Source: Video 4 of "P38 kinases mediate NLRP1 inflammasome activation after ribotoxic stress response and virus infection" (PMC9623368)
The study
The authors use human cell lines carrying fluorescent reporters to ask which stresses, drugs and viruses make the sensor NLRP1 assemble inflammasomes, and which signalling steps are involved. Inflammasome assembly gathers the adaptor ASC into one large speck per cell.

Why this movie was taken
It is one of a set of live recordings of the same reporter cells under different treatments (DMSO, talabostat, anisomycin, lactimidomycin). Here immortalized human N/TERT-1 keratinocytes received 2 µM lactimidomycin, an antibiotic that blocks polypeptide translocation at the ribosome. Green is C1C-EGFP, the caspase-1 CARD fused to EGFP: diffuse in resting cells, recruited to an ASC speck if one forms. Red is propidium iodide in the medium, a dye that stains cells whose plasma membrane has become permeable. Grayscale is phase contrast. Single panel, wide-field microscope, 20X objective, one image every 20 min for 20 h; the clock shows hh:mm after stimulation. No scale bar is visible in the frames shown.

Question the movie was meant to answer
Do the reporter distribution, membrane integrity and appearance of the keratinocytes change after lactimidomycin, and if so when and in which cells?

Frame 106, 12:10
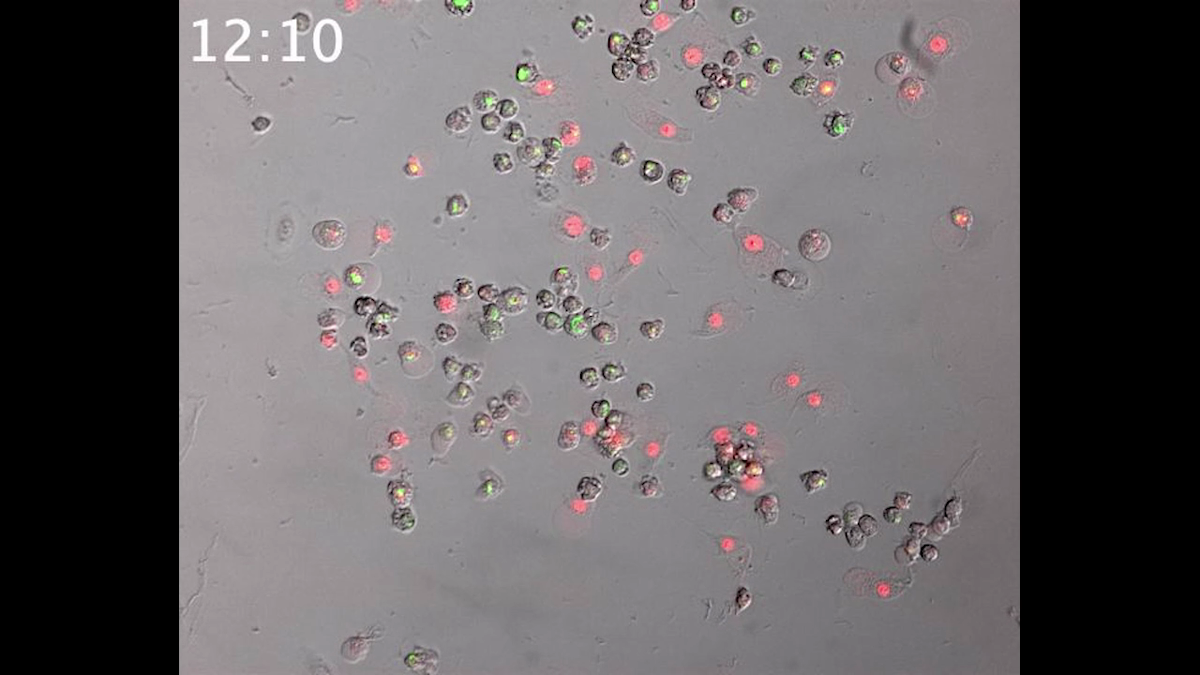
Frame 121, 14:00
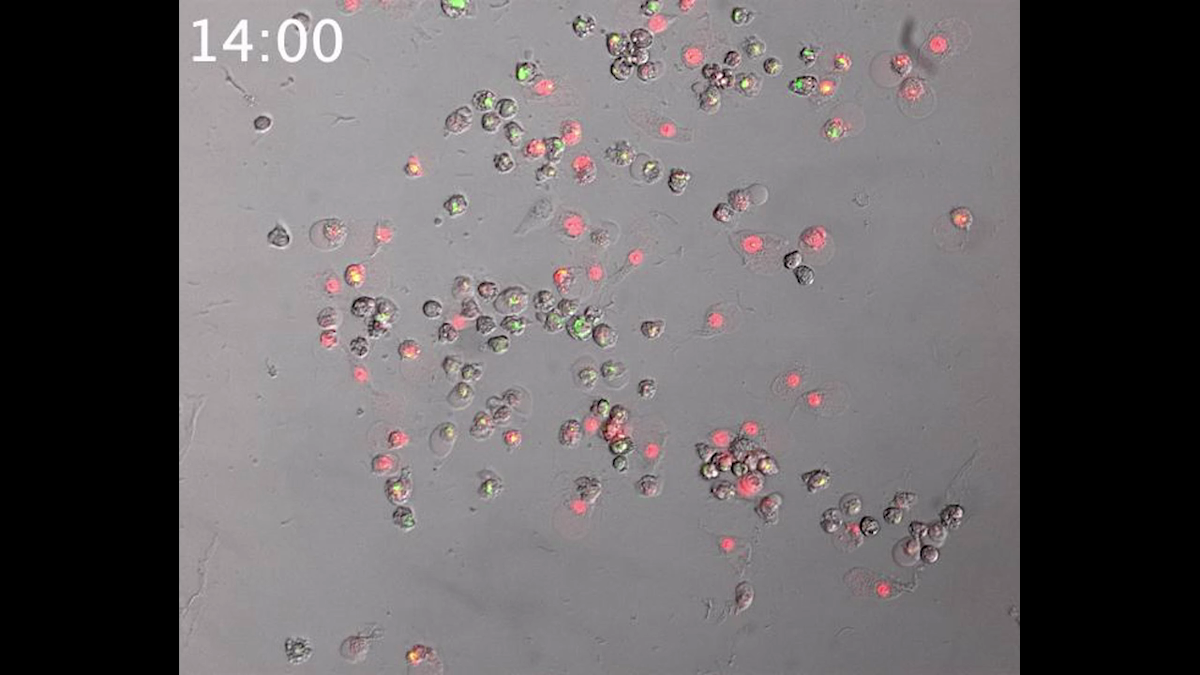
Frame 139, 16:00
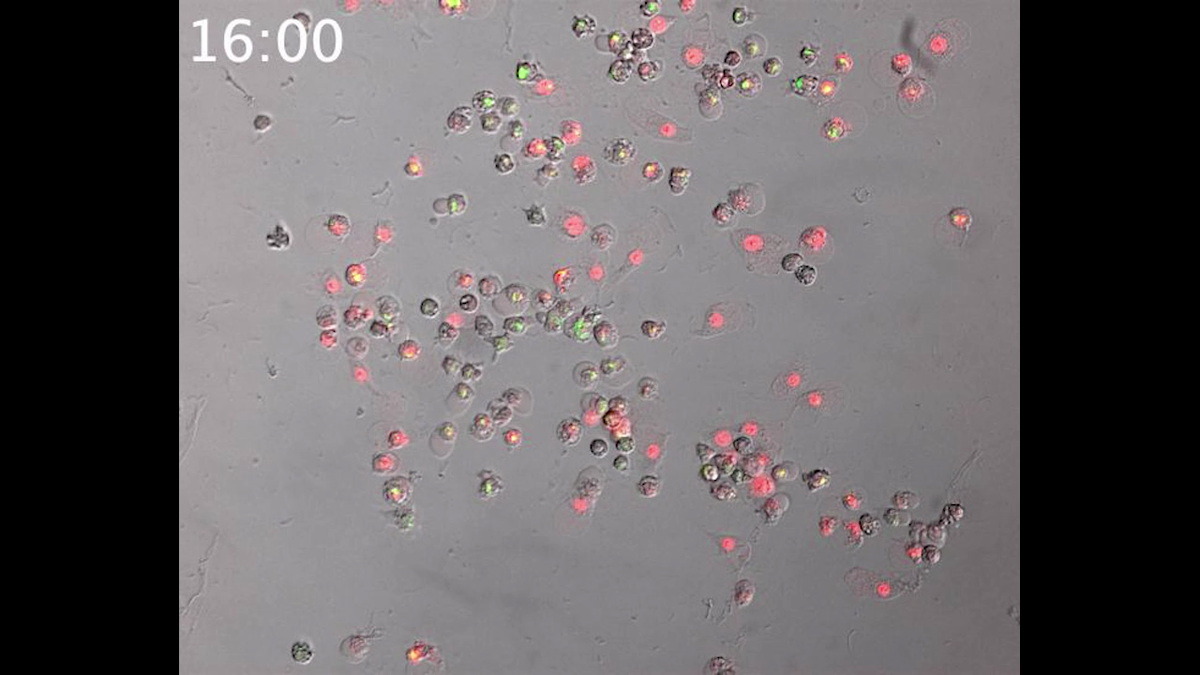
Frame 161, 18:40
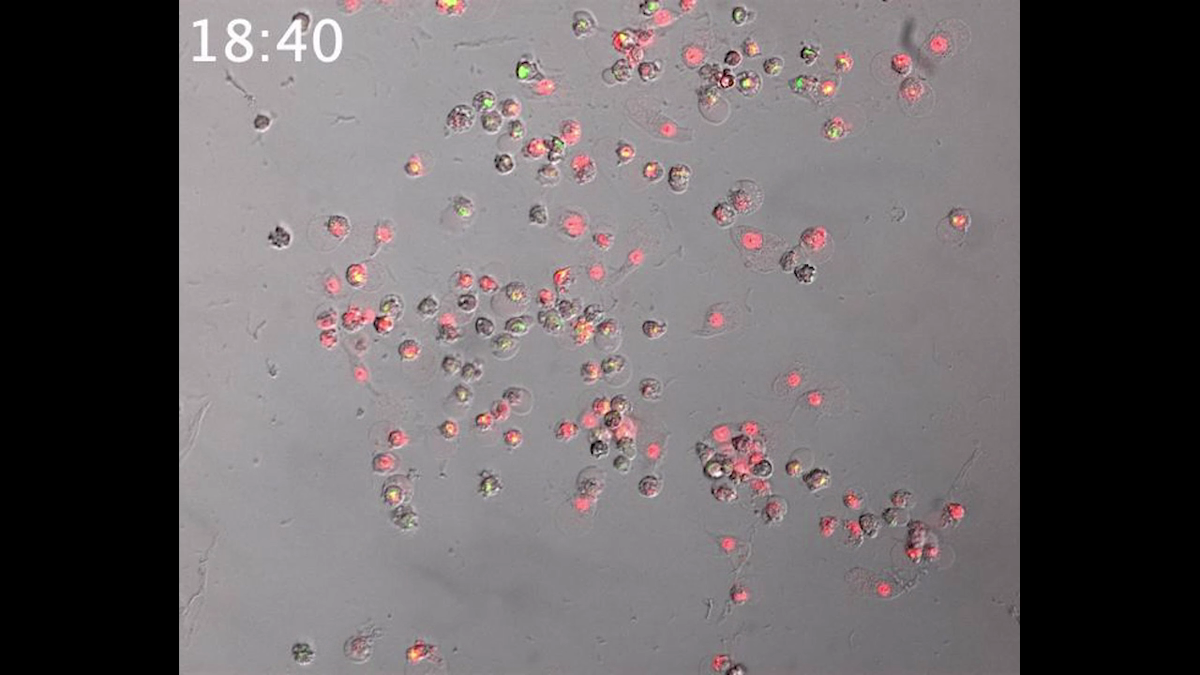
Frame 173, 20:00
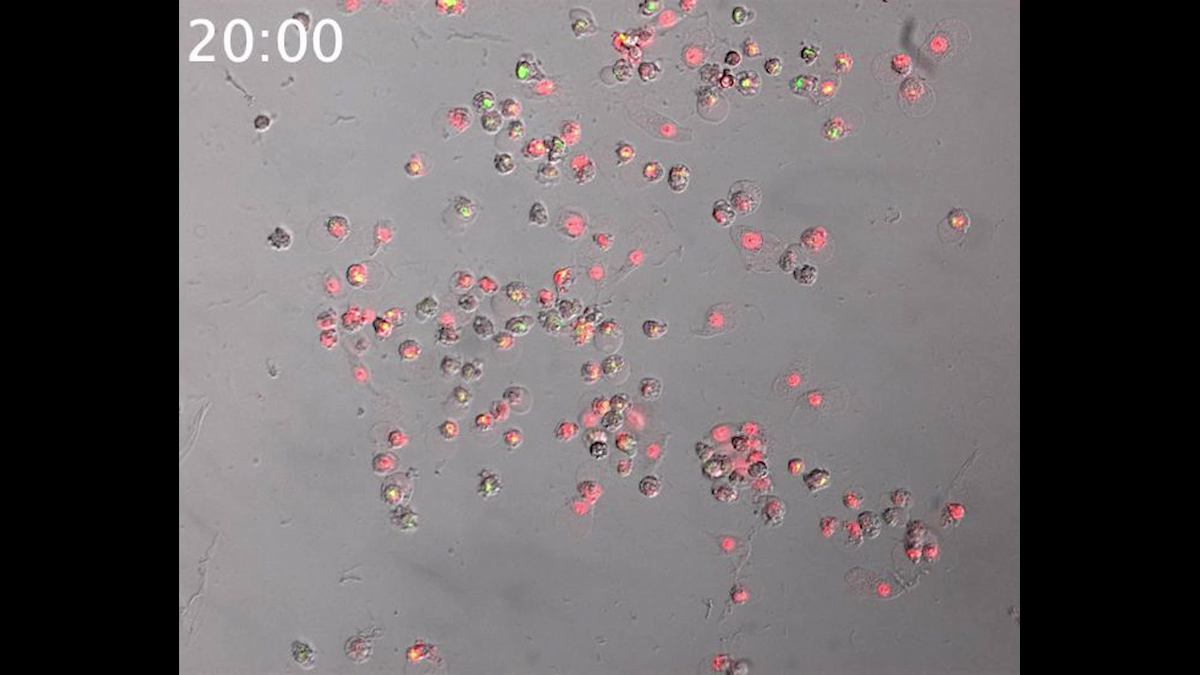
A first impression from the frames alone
A faint spread cell appears among contracted cells at about 12:00, elongates until about 14:10, then collapses into an angular compact body. Seen: at 11:20 no separate flat cell is evident here. A faint granular flat cell is present by 12:00 (frame 104), is elongated at 14:00 to 14:10, is round at 14:40, and then stays a compact, angular, dye-excluding body to 20:00. Almost every neighbour contracted hours earlier. Inference: this may be a survivor crawling out from under the cluster, or a rounded cell that re-attached and partly re-spread (an anastasis-like recovery) under sustained translation block. Either would mean cytoskeleton and adhesion still work about 14 h into the drug in at least one cell. A passive flattened remnant is the dull alternative.

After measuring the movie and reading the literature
A late survivor crawls out, then collapses
About twelve hours into a ribosome-blocking drug, one still-spread skin cell emerges from beneath dead neighbours, stretches, and then shrinks within ten minutes, as three other cells still spread at that hour also do; none of 21 isolated rounded cells checked was seen to spread again.

The first reader saw a real cell, but its origin cannot be tracked: for about 2 h (8:40-10:40) it is hidden, and no death or recovery marker exists in the movie.

Seen: below the upper chain of contracted keratinocytes a pale granular cell separates from a dark mass at 11:40-11:50, sits flat to 13:40, stretches to the lower left at 13:50-14:30, and by 14:40 is a small dark angular body that stays put to 20:00. It is not drift: a dead nucleus nearby shifts about 2 px in 15 h. Texture doubles in one 10-min step at collapse. The cell shows no clear propidium iodide entry and no clear speck.

Inferred: it is a survivor hidden by corpses. A faint flat cell is there in each image from 6:50 to 8:10 and slides under the rounded cells at 8:20-8:30. When the late cell pulls away, a speck-bearing body is left behind. Against this, the mass compacts and blebs before the cell emerges, so brief retraction or recovery is not excluded.

Two counts favour the plain reading. First, 4 of 4 unstained spread cells identified at 12:10 contracted by 14:40, at 12:40, 12:50, 14:00 and 14:40, and none is evident at 15:00. One of them sits flat beside a corpse and then crawls off, much like this one. Second, 0 of 21 isolated bodies contracted at 9:00 re-spread by 20:00. That leaves an upper limit near 14%, and isolated bodies only stand in for one in a cluster. One of the 21 lost texture while unstained and later stained: swelling, not spreading.

The late cells are not a uniform class. The bottom-edge one gains green, and another late-rounding cell at the right edge becomes propidium-positive by 18:00. In anisomycin a single flat cell lasts to 14:20 and appears compact by 16:00. DMSO and talabostat cannot test this.

What survives is modest: adhesion and cytoskeleton still work in at least a few keratinocytes 12-14 h into the drug, and contraction is staggered. The source paper gives this only in bulk: DRAQ7 still rising at 20 h, and caspase-3 and PARP cleavage. Recovery from apoptosis is known once stress is relieved; this movie does not show it under a continuing block. I put ordinary late survival at about 80%, retraction at 9% and recovery at 8%. A cell-body label with a caspase-3 reporter would decide.

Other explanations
Recovery (anastasis-like re-spreading of a contracted cell), about 8%. For: a small compact body not resolved before appears at (552,150) at 9:20-10:00, enlarges and blebs, and its granular part is continuous with F at 11:40. Against: 0 of 21 isolated rounded bodies re-spread, a speck-bearing body is left behind, and the drug stays on. The 21 were isolated bodies, not cells in clusters like F's, so the test is indirect.
Brief retraction of a living cell, crowded or tugging on corpses, then re-spreading with no death programme, about 9%. Same images; not separable from occlusion here.
Passive remnant, drift or focus artefact, about 2%. Against: F moves about 20-27 px, polarises, and contracts in one interval while nearby objects stay put.
Swelling corpse, about 1%. Among the 21, many ballooned with a smooth clear bleb and several later took up PI; body #10 lost texture (s.d. 32 to 18, 9:00 to 14:00) while low in PI and was PI-positive at 18:20. So texture loss alone is not re-spreading. F instead polarised, then regained texture, without PI.

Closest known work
Nearest opened: PMC9623368 (source; passages and figures). Same cells, drug and gradual bulk death. Left as new: only a single-cell description of late contraction in 4 of 4 cells spread at 12:10, and one emergence from under corpses.
PMC5655817 (anastasis Q&A, passages opened): shrinkage and blebbing followed by recovery and migration once stress is relieved; if it persists, apoptosis dominates. Differs: the drug stays on here and no recovery is shown.
PMC11903881 (Portimine A in human keratinocytes, passages opened): ribosome block to ZAKα, NLRP1 and caspase-3; no late-survivor tracking in those passages.
Abstract only, not opened: PMC4461398 (TRAIL fractional killing, cell-to-cell timing of caspase activation); PMC1368985 (cycloheximide makes Dictyostelium round up and stop, unlike F); PMC9942801 (survival after direct caspase activation).

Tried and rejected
Automatic segmentation of F failed and was discarded. Drift and repeated frames ruled out. The yellow-speck body as F's precursor was rejected because it remains after F leaves. My earlier statement that F's rim is visible to 9:00 was dropped: it is clear only to 8:30.
Re-spreading test: 27 detections at 9:00, 6 excluded (#1 dirt, #22 and #24 frame border, #16 still flat, #12 replaced by moving neighbours, #19 already PI-positive), leaving 21 (#13 is a doublet counted once); 0 re-spread. Scored by eye by one reader at 12 time points, so a brief episode between them could be missed.
Findings against a uniform class of speck-free, PI-excluding survivors: the bottom-edge cell gains green (98th percentile 24 at 20:00), and a right-edge cell flat at 12:00 rounded by 12:40 and is PI-positive by 18:00. That wider claim is dropped.
Searches on recovery under translation block found no close match.

